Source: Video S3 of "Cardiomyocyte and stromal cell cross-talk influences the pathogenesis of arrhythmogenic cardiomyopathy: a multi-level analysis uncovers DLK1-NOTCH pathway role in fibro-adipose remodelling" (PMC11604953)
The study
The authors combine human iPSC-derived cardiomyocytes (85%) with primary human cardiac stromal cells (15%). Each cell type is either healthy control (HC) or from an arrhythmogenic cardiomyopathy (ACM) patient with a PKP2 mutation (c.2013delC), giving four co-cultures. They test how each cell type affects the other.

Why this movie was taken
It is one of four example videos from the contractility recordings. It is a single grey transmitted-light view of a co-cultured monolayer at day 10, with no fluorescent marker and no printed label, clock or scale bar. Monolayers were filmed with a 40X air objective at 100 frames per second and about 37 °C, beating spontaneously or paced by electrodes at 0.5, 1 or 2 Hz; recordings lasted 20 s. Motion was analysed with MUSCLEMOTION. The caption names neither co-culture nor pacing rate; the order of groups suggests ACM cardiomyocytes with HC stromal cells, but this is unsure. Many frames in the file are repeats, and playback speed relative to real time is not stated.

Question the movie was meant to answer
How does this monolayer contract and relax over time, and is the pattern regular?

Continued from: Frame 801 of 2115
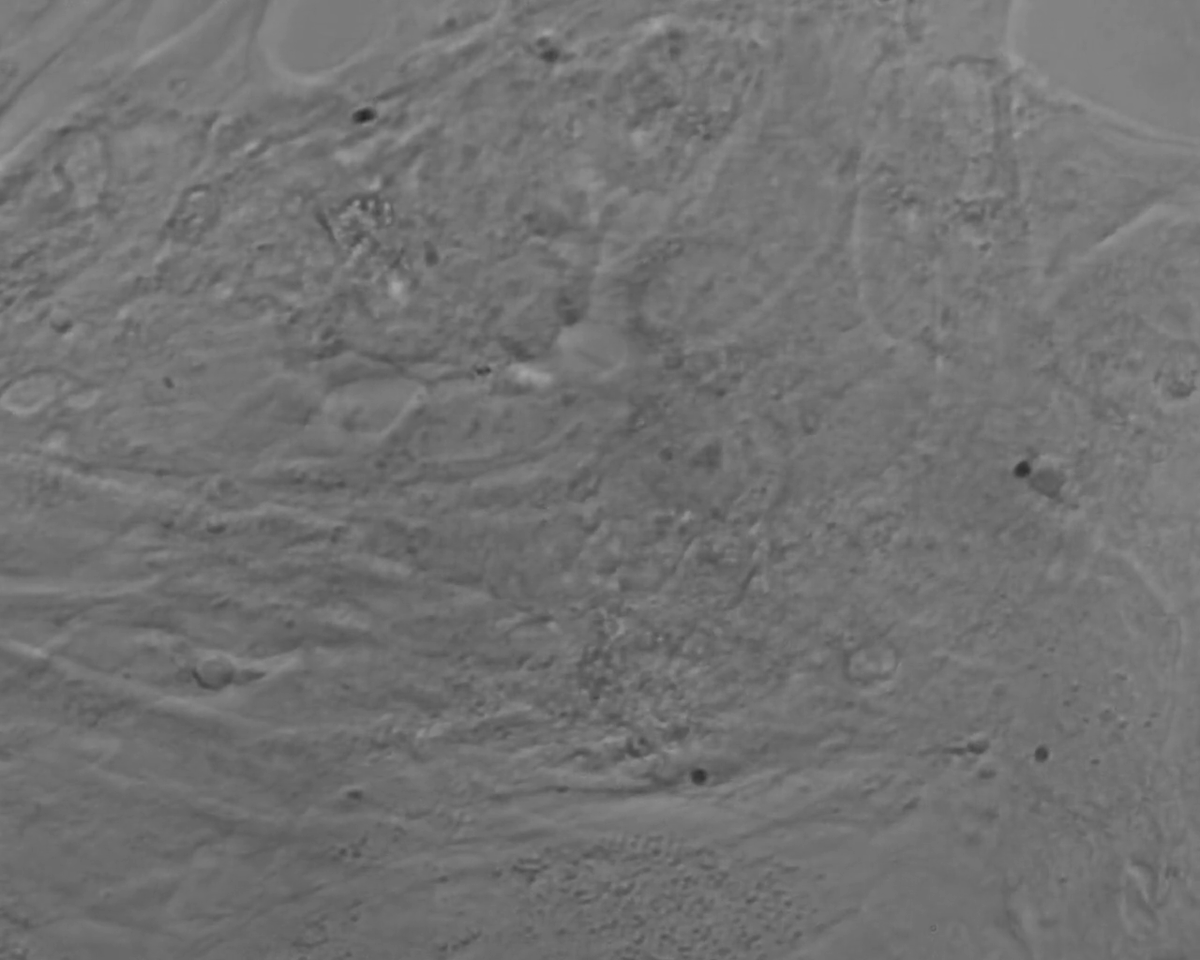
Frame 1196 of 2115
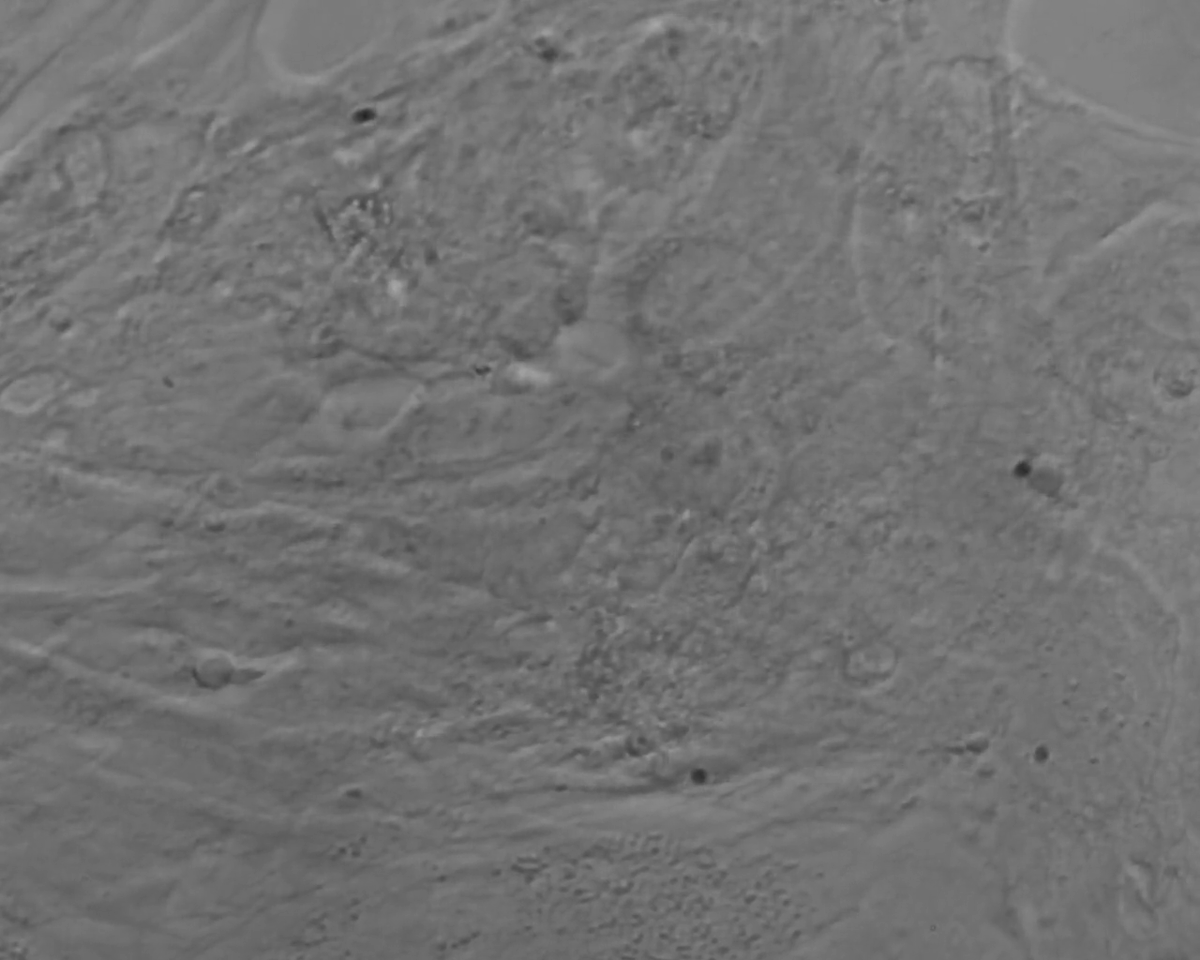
The sheet is still beating in the same pattern, with no visible loss of coordination or adhesion. In the last beat of the interval, the small body among the parallel fibres starts inward between frames 1109 and 1121, stays near its furthest point from about 1137 to 1163, and is nearly back by 1183. The crease beside the pale lens-shaped cell becomes clear only by 1133, is deepest while the fibres are held in and just after, leaves a faint fold at 1183 and is smooth at 1196. Buckling therefore trails the pull at both ends, which fits a soft cell that folds only once its neighbours have shortened enough and recovers viscously. Later activation of nearby cells remains possible.

The four beats here start 99–100 frames apart and travel almost equally far. That constancy favours external pacing or a stable pacemaker, with no skipped or extra contraction. At a similar phase to 801, landmarks on both sides have shifted slightly the same way, the tail of the whole-field drift rather than growing contracture. Intact borders suggest junctions tolerate repeated load, which says nothing about finer desmosomal defects.

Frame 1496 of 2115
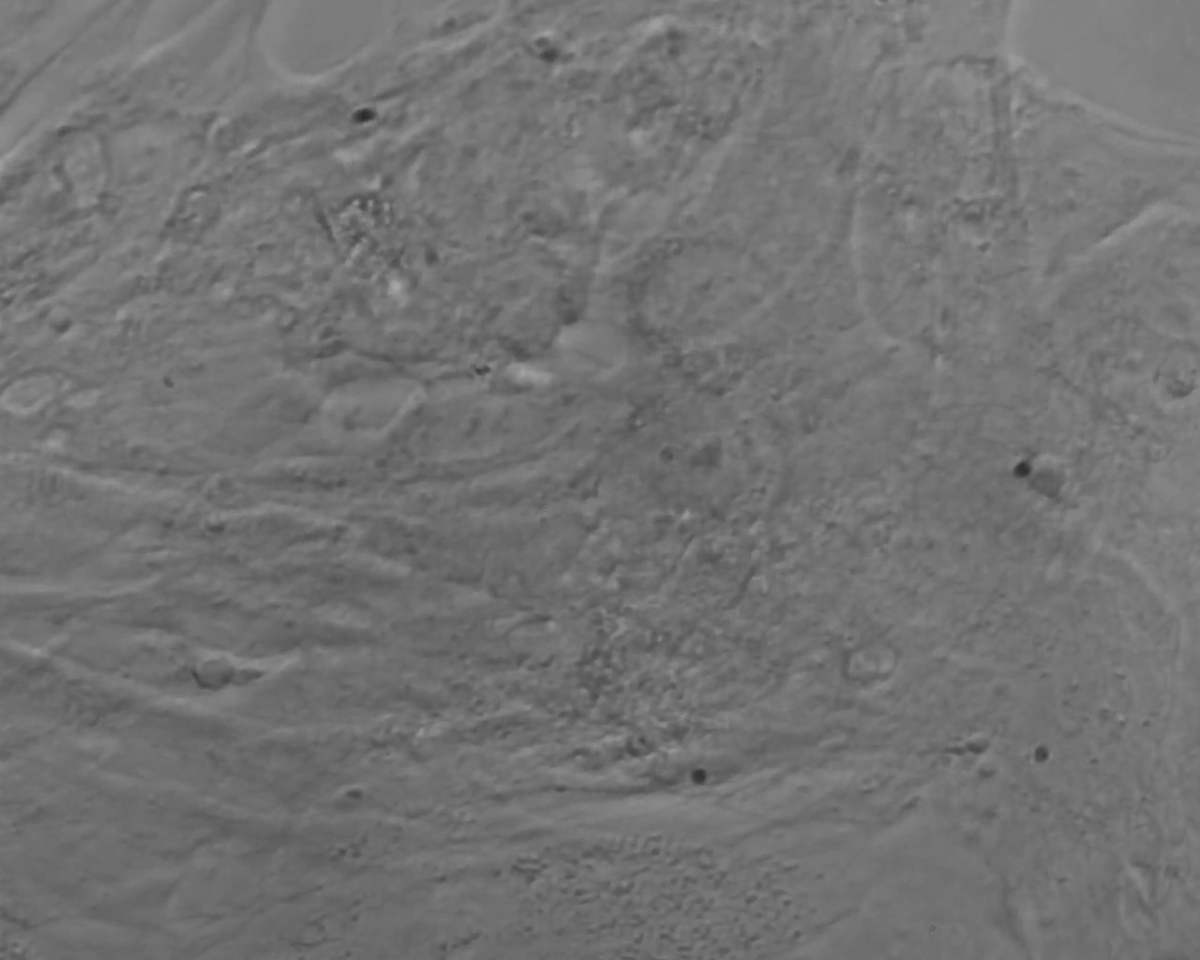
The sheet is still contracting and recovering in the same way, with no visible drift in its resting shape. The small body among the parallel fibres starts inward between frames 1409 and 1421, is furthest in around 1446–1459 and is nearly back by 1483. The pale lens-shaped cell creases from about 1433, is most folded near 1459–1471, still shows a fold at 1483 and smooths by 1496, so its buckling again lags the fibre pull.

The three beats of this interval start 99–100 frames apart, favouring a steady pacemaker or external pacing. The fibre region takes about 21 frames to make most of its inward movement and about 26 to give it back, with a slow last part. Faster rise than recovery is expected if calcium release is quicker than its removal and recoil is damped by matrix.

At nearly the same phase as 1196, flatter cells and gap edges return to almost the same places, arguing against growing contracture. No new gap opens, so adhesion holds at this scale.

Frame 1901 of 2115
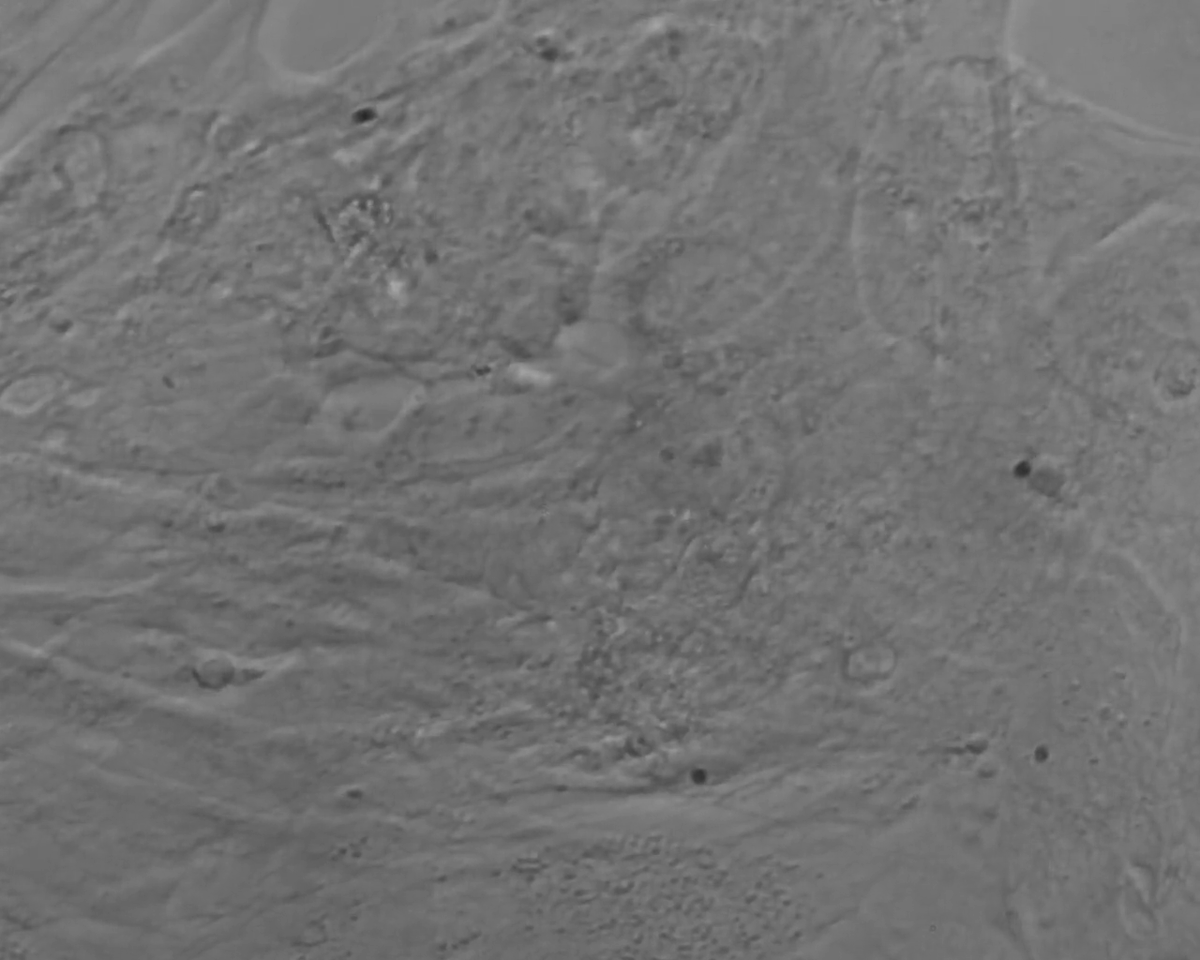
The sheet is still contracting and recovering in the same order late in the recording, so excitation and force transmission appear stable at this scale. The small body among the parallel fibres starts inward near frame 1813, is furthest in around 1839–1851 and is mostly back by 1876. The pale lens-shaped cell starts to crease around 1826, is deeply folded by 1839–1863, remains folded at 1876 and is nearly smooth by 1889, again recovering after the fibres release.

The four beats of this interval start 99–100 frames apart, and counted from the first onset none has been skipped or added. Pacing or a stable spontaneous pacemaker would both produce this. The fibre body also travels the same distance each time, with no alternation of strong and weak beats, which argues against calcium alternans at this rate.

At a similar phase to 1496, cell borders and gap edges have returned to nearly the same positions, arguing against progressive contracture or junction failure. This regularity does not identify genotype or exclude subtler calcium or desmosomal defects.

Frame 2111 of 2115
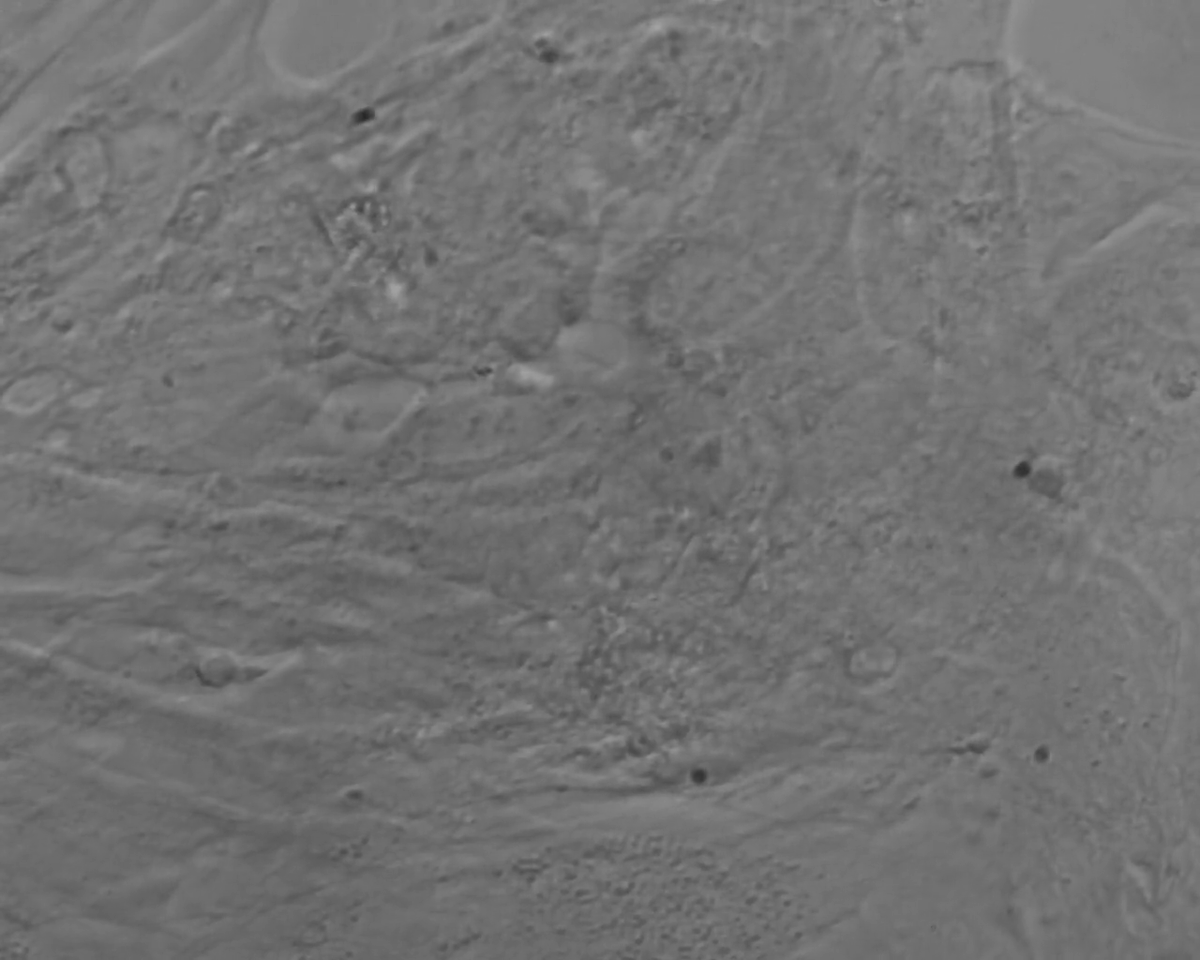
The sheet ends the recording as it began, with two more complete contractions and recoveries in this interval. In the second, the small body among the parallel fibres starts inward between frames 2011 and 2023, stays near its furthest point from about 2036 to 2061, is partly released by 2073 and is back by 2086. The pale lens-shaped cell is deeply folded by 2036, still folded at 2073 and smooth by 2099, so its buckling again outlasts the fibre pull.

The two onsets keep the same spacing, bringing the count to 21 beats with a mean cycle of 99.6 frames, beat-to-beat scatter well under 1% and nearly equal travel. Calcium cycling and excitation are therefore probably uniform from beat to beat, whether paced or spontaneous. Compared with 1901, the flatter side has not moved outward on its own; the small shift is shared by the fibre side, so it does not show extra relaxation.

The beats are regular, regionally staggered and fully reversible, with no new gap; genotype and subtler junctional or calcium defects remain unresolved.

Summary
This sheet of iPSC-derived cardiomyocytes and cardiac stromal cells works as a mechanically linked network. Calcium transients presumably drive sarcomere shortening, while junctions, matrix and non-beating cells carry the load and recoil. After a quiet start, the first contraction began around frames 17–21. The fibre region and the flatter region drew together, most of the way by about frame 41, and peaked near 61. By 76 the fibres had given back about two fifths of their travel, the far-edge flatter cell about a fifth and the upper granular cell almost none; by 101 all were back near rest. The pale lens-shaped cell folded during each closely followed beat and smoothed after the fibres released. The sheet completed 21 beats, with no missing or extra one, at a mean cycle of 99.6 frames. No new gap or growing contracture appeared.

The whole field drifted slowly one way to about frame 300, back past its start by about 500, and was nearly steady from about 1200. Fibres, flatter cells and gap edges shared this shift, so it is not a change in resting length. The dark spots did not follow it and probably lie in the optics, so they cannot exclude drift. The opposed motions within each beat still show contraction.

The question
The monolayer contracts, holds and relaxes fully in a regular, repeated cycle. Onset spacing varied by only about 0.2 frames (standard deviation), and the fibre body's travel by a few percent at most, with no pause, extra beat, alternation or fatigue. Two of the other example videos, S1 and S2, repeat at the same cycle of about 99.6–99.8 frames. Separate cultures are unlikely to share a spontaneous rate, so pacing at 1 Hz, filmed at about 100 frames per second, is the best explanation. Each frame would then be about 10 milliseconds, though the file states neither pacing nor speed. In video S4 the same motion measurements show added second contractions in most later cycles, so such events would have been seen here. Regularity here therefore probably means that the sheet followed each stimulus without extra beats, not that it would be regular unpaced. Genotype effects cannot be judged from one recording per group.

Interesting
1. The lens-shaped cell buckles and recovers late, where the tissue between it and the upper granular cell is squeezed by about a tenth. It may be a soft stromal cell or a weakly contracting myocyte compressed by its neighbours. Repeated folding is certain; identity is a guess. Staining the same cell for troponin and vimentin, with stiffness measured by atomic force microscopy, would test this.

2. Release is staggered more than onset. At half-travel the far-edge flatter cell lags the fibre body by about two frames on the way in and five to six on the way out, and the upper granular cell moves first yet releases about eight frames later. This recurs in every beat measured. Late activation alone does not explain it; slower calcium removal, slower cross-bridge detachment or holding by neighbours could. Simultaneous voltage and calcium mapping with traction force microscopy would separate these, and repeating it after blebbistatin would show whether electrical delays remain without motion.

3. The fibre region stays displaced for about half of each cycle, near half a second if paced at 1 Hz, with a rounded plateau and a release slightly slower than the rise. This could reflect prolonged calcium, slow cross-bridge detachment or matrix viscosity. The strip between the fibres and the lower patch is stretched by a few percent meanwhile, so passive recoil is probably part of the release. Original timestamps, calcium imaging at several pacing rates and a myosin or SERCA modulator would test it across the four co-cultures.

